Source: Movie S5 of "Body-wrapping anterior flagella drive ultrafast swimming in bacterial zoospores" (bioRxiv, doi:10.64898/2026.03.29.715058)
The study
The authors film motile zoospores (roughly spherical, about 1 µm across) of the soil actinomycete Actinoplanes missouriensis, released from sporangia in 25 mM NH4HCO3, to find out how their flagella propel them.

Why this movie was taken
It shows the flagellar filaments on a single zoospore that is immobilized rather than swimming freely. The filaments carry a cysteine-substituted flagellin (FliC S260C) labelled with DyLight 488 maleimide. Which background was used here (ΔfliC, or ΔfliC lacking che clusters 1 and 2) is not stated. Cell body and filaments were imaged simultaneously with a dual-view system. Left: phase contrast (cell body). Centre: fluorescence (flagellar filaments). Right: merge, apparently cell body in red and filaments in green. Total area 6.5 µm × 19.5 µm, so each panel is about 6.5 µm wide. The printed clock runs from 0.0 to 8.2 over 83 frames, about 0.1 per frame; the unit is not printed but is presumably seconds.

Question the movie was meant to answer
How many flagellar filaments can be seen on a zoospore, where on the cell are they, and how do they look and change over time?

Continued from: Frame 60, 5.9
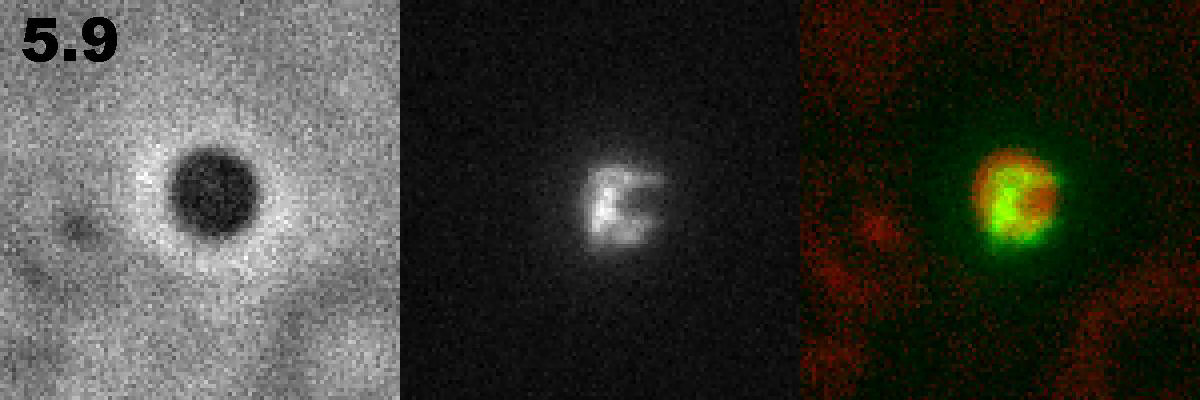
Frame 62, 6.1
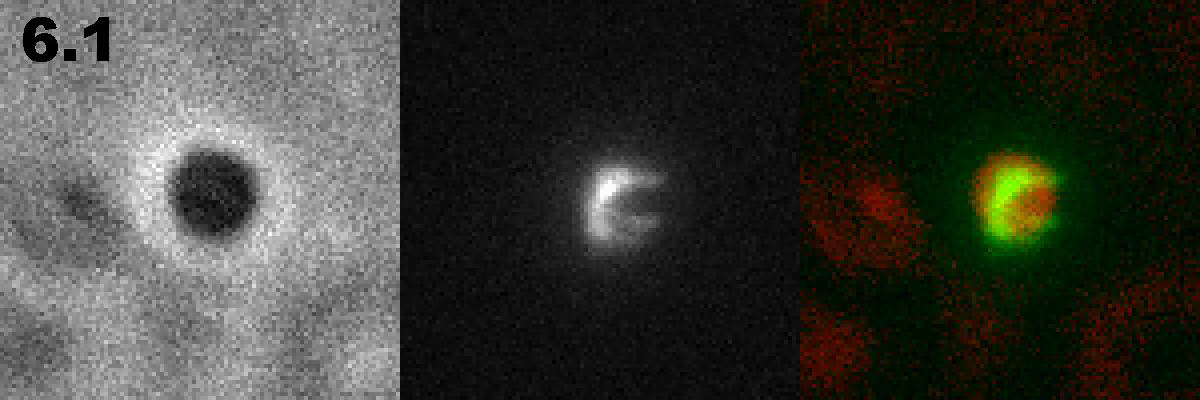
The filaments keep the C-shaped arrangement they have held since 5.7, while part of the labelled material within it shifts. At 6.0 the labelled FliC is almost unchanged. By 6.1 the brightest signal has moved from the lower part of the upright base to the corner where the upper arm begins, and the lower hook has dimmed to a thinner prong. Both arm tips stay nearly in place, still reaching toward the weakly labelled side of the stationary zoospore.

A mobile filament has probably swung from beside the lower hook to lie along the upper arm, adding its signal there. This fits the idea that it lay against the body after 5.7 and did not disappear. A change in tilt or focus of only two filaments could redistribute brightness in the same way, so this interval does not narrow the count of two to four. The steady tips again suggest paused or surface-caught ends, unless rotation matches the sampling.

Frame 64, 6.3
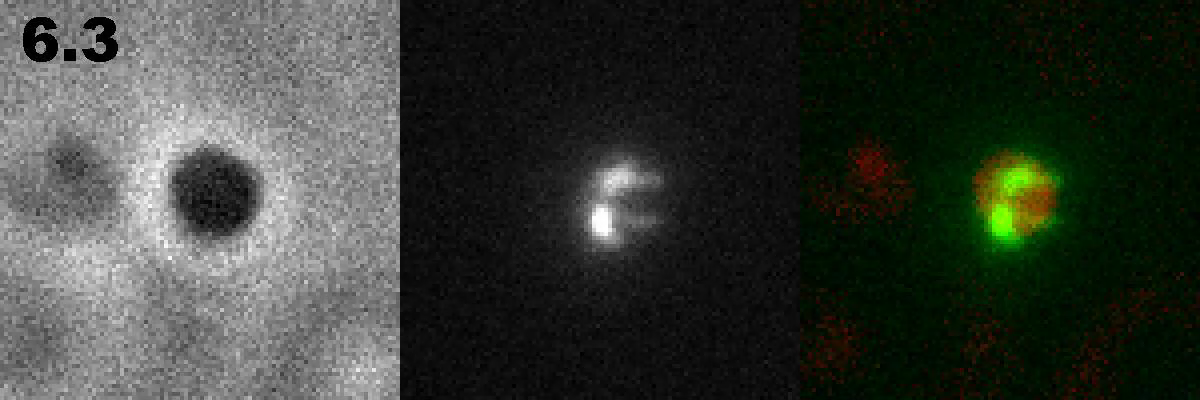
The mobile part of the flagellar system swings back toward the lower base within about 0.1 s, then pauses there. At 6.2 the brightest labelled FliC has left the upper corner and become a compact, upright spot where the lower group starts, and at 6.3 it is almost unchanged. The upper arm's tip and the thin lower prong keep their places, so only part of the system moved, again favouring a separately driven filament over rocking of the whole zoospore. The shift noted at 6.1 was therefore a brief excursion, not a lasting move onto the upper arm.

The spot is probably a filament seen nearly end-on, or overlapping strands. As it forms, a dim gap opens between it and the upper arm, as at 5.1, and it persists for two frames. This supports at least two filaments with neighbouring bases on one side of the body, although a filament arching out of focus could leave the same gap. A third filament remains plausible but unproven.

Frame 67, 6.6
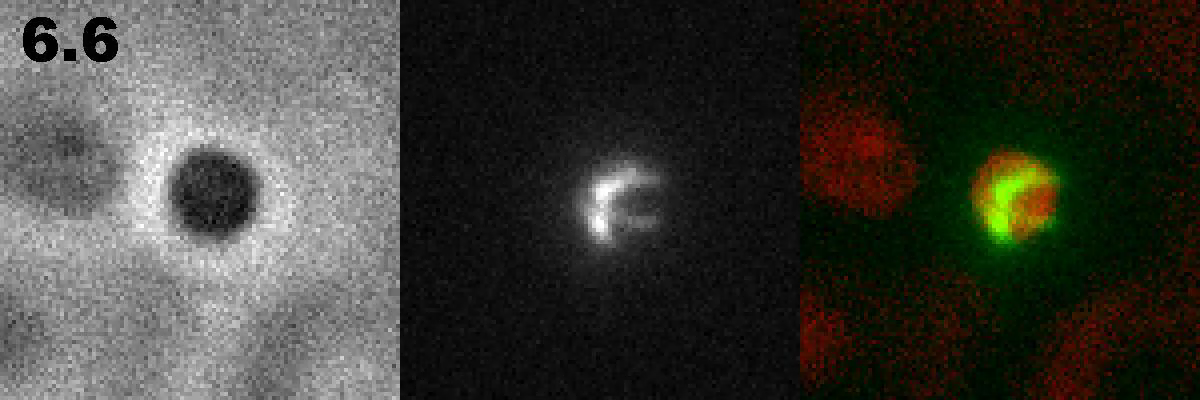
The mobile part of the flagellar system leaves its pause beside the lower base and spreads back toward the upper arm, this time over about 0.2 s and not in one frame as at 6.1 to 6.2. The compact spot of labelled FliC weakens at 6.4 as the upper arm brightens. By 6.5 the two form an almost continuous arc, which changes little by 6.6 apart from a slight notch midway. The upper tip and the thin lower prong keep their places and nearly their brightness throughout, so those parts are probably paused or caught.

A filament seen nearly end-on at 6.3 has probably tilted to lie along the body. Fast swings, slower shifts and pauses suggest hindered or intermittently turning motors, although sparse sampling could create that unevenness. The gap at 6.3 has mostly closed, so it is weaker evidence for separate bases than I suggested. One-sided attachment still holds, and the count remains two to four.

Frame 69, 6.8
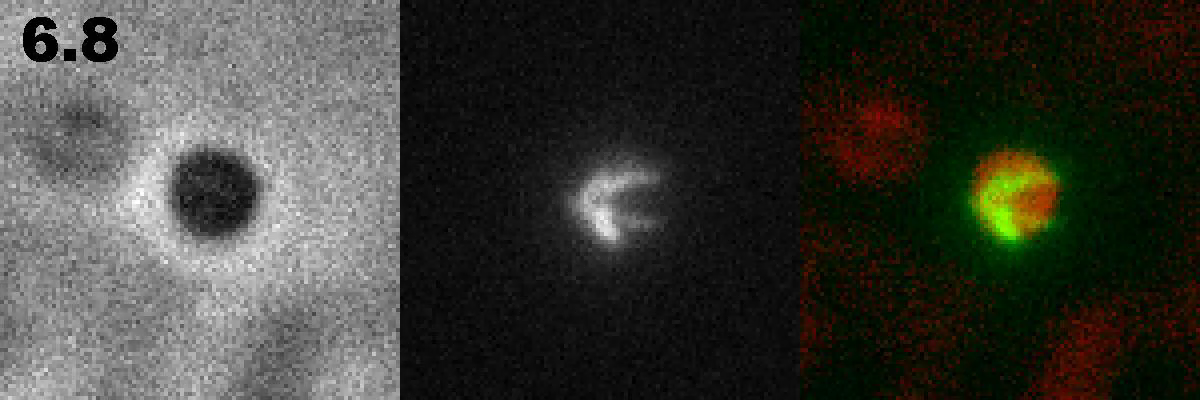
The filaments open from a rounded arc into a pointed V over about 0.2 s, mainly by moving at their middle while their outer ends stay nearly in place. At 6.7 the notch in the labelled FliC has smoothed over. By 6.8 the joining region has shifted outward to the zoospore's edge, the upper arm is straighter and dimmer, and the formerly upright lower part slants across the body. The upper tip and thin lower prong barely move, and the body stays put.

Stiff filaments do not normally kink sharply, so the V probably marks two filaments or bundles meeting near closely spaced bases, although a short helix could look pointed in projection. Their turning or tilting, probably motor-driven, could shift this meeting point while surface contact steadies the tips. A slight roll of the body could contribute. The prong leaves beside the bright lower end, which hints at a third filament, but two to four remain possible.

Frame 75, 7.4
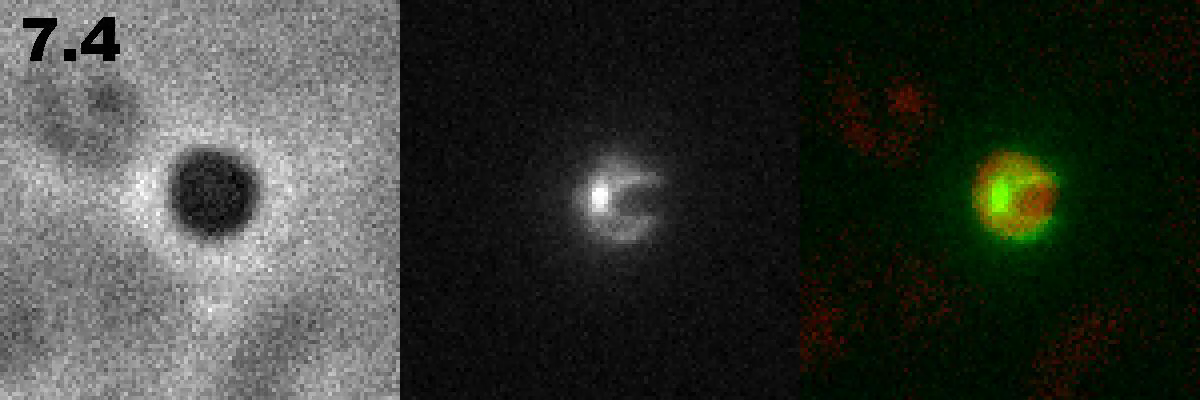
The filaments draw much of their signal into one compact spot between the two arms, first quickly and then more gradually. The V of labelled FliC lasts through 6.9, but by 7.0 an upright bar has replaced its point. From 7.1 the brightest signal concentrates midway along this bar and stays there, while the bar's lower end fades. The thin lower prong becomes a curved hook by 7.2, with a short tail past the zoospore's edge that is gone by 7.4. The upper arm's tip barely moves.

A mobile filament has probably turned from lying along the body to pointing along the viewing axis, as suggested at 6.3, though overlapping bases could also make the spot. The prong's change shows that the lower part was not fully caught, and the steady upper tip argues against whole-cell rocking. The V's point was short-lived, so it located the bases less reliably than I suggested at 6.8. Spot plus two arms would suit three filaments, but two crossing ones remain possible.

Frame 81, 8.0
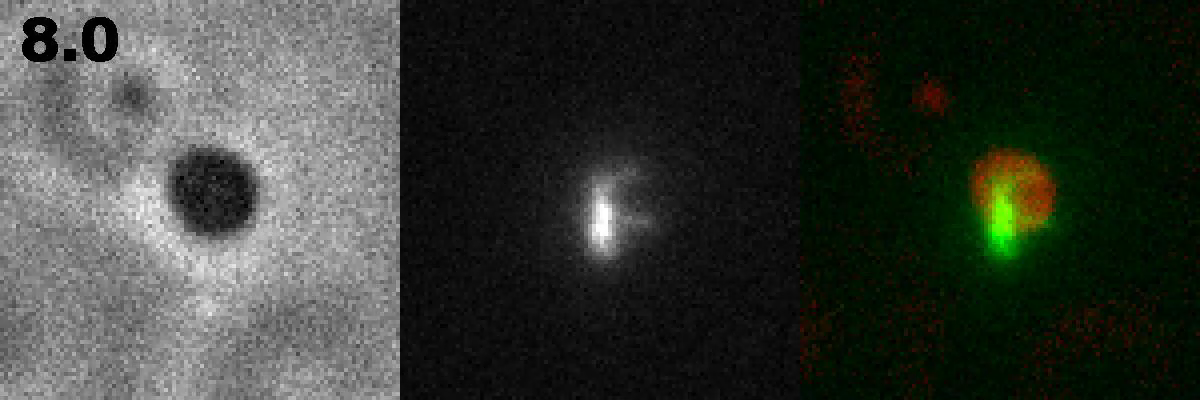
The mobile filament or bundle swings back into the image plane and then drops abruptly past the zoospore's edge, reversing the change seen from 7.0 to 7.4. The compact spot of labelled FliC and both arms hold nearly steady through 7.6. At 7.7 the spot begins to extend downward, and by 7.8 it is an upright bar that changes little at 7.9. At 8.0 the bar, about 1.2 µm long, lies some 0.2 µm lower and reaches beyond the body, which has not moved. This is the largest change between successive frames so far. The lengthening supports reading the spot as a filament seen nearly end-on.

Meanwhile the lower hook straightens into a prong at 7.7, leaving the bar partway along its length, and then holds. The upper arm fades at 7.8 to 7.9 and is still faint at 8.0, probably because it tilted out of focus or moved during the exposure, so it is not permanently caught. A steady prong beside a moving bar again argues against rocking alone. Bar, upper arm and prong suit three filaments, but the bar and upper arm could be one curved filament, so two remain possible.

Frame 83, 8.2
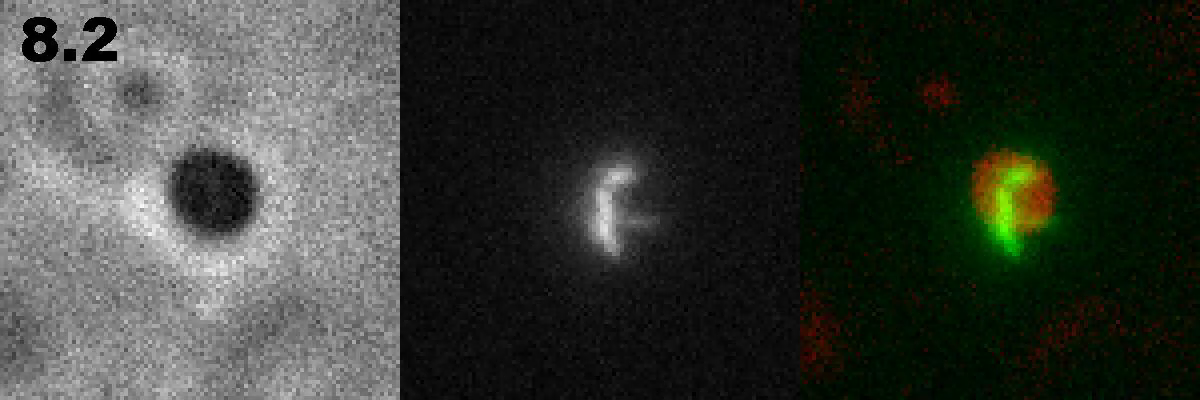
The upper arm returns at 8.1, after fading from 7.8 to 8.0, so it had probably only tilted out of focus or blurred. It comes back steeper than before, so it has also moved. At 8.1 the labelled FliC forms this arm and a separate brighter patch low on the bar, with a dimmer stretch between. By 8.2 they join into a sharper, wavy strand about 1.5 µm long, its lower end now a tail slanting past the zoospore's edge. The faint prong, leaving partway along this strand, hardly moves, which again favours separately moving filaments over rocking of the whole body.

The strand could be one short helical filament or two overlapping ones, so with the prong this form holds two or three filaments, while the four-ended forms seen earlier allow a fourth. Over the whole movie, the filaments stay gathered on one side of the body and look short, with arms of about 1 µm. They alternate between quick swings and pauses, probably driven by motors hindered by the surface, but this sampling cannot give rotation rate or direction.

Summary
The zoospore is a dispersal cell that, like other flagellated bacteria, presumably swims by turning helical filaments with motors in its envelope. Here the body stays in place while its DyLight-labelled FliC keeps rearranging, so immobilization stops travel but not filament movement. The filaments begin as a one-sided, overlapping mass (0.0), open into arms that cross the body (from 0.4), splay into four ends (1.3 to 1.4), then hold an open, forked form (1.8 to 2.2, the stillest of the early spells). Later, long quiet spells (2.6 to 3.1, 4.0 to 4.6) alternate with swings, the first of them from 3.2 to 3.8. The upper arm moves while the lower holds (4.8 to 5.2), then the reverse happens (5.3 to 5.4). A mobile part gathers into a compact spot (6.2 to 6.3, 7.1 to 7.6), lengthens into a bar (7.7 to 7.9) and drops past the body's edge at 8.0, the largest single change. By 8.2 the filaments form a wavy strand plus a faint prong. Separate motors, hindered by the surface, probably cause this, although slight body rocking may contribute. Total signal falls by about a third, probably from bleaching and not filament loss.

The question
The movie answers the question partly. It shows location best: the filaments spread from one side of the zoospore throughout (0.0, 1.8, 4.7, 6.3, 8.2), although a projection cannot show exact bases or filaments hidden above or below the body. At least two filaments or small bundles are needed. Three ends are usual (1.8, 8.2) and four recur (1.3 to 1.4, 4.2, 4.6, 5.1), so three or four filaments are the most natural reading, but overlap and crossing prevent an exact count. They look short and curved, with arms of about 1 µm and a strand of about 1.5 µm at 8.2. They swing, pause and tilt within 0.1 to 0.5 s, but this sampling cannot give rotation rate or direction.

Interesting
1. The filaments mostly lie against the body. Some reach past it (3.4, 3.6, 4.8, 5.5, 8.0), and a short tail does so for longer (about 3.8 to 4.6), by only about 0.3 µm. Surface trapping is not needed to explain this, because in the study's other movies freely swimming zoospores also carry their labelled filaments as an arc against one side of the body. I am fairly sure of the pattern; electron microscopy would give length and base positions.

2. One arm can move while another holds (4.8 to 5.4), whereas the swimming cells usually show one joined arc. This suggests that immobilized filaments come out of the bundle and their motors are not tightly coordinated here. I am fairly sure the movements are unequal, less sure that separate motors cause them. High-speed imaging with a marker on the body would separate this from rocking; paralysed-motor mutants would test for Brownian movement.

3. Long pauses end in abrupt swings (around 2.0, 2.6 to 3.2, 7.1 to 7.7). These could reflect motor stops, surface catching or sampling in step with rotation. The last is least likely: in a high-speed recording of a swimming cell the bundle comes round about 80 times a second, which would smear into a broad band over 0.1 s, unless the exposures here (not stated) were very short. Zoospores are known to stop swimming where they can grow (PMC10733313), so arrested motors are plausible. Faster imaging, varied attachment and comparison of strains with and without *che* clusters 1 and 2 would help.

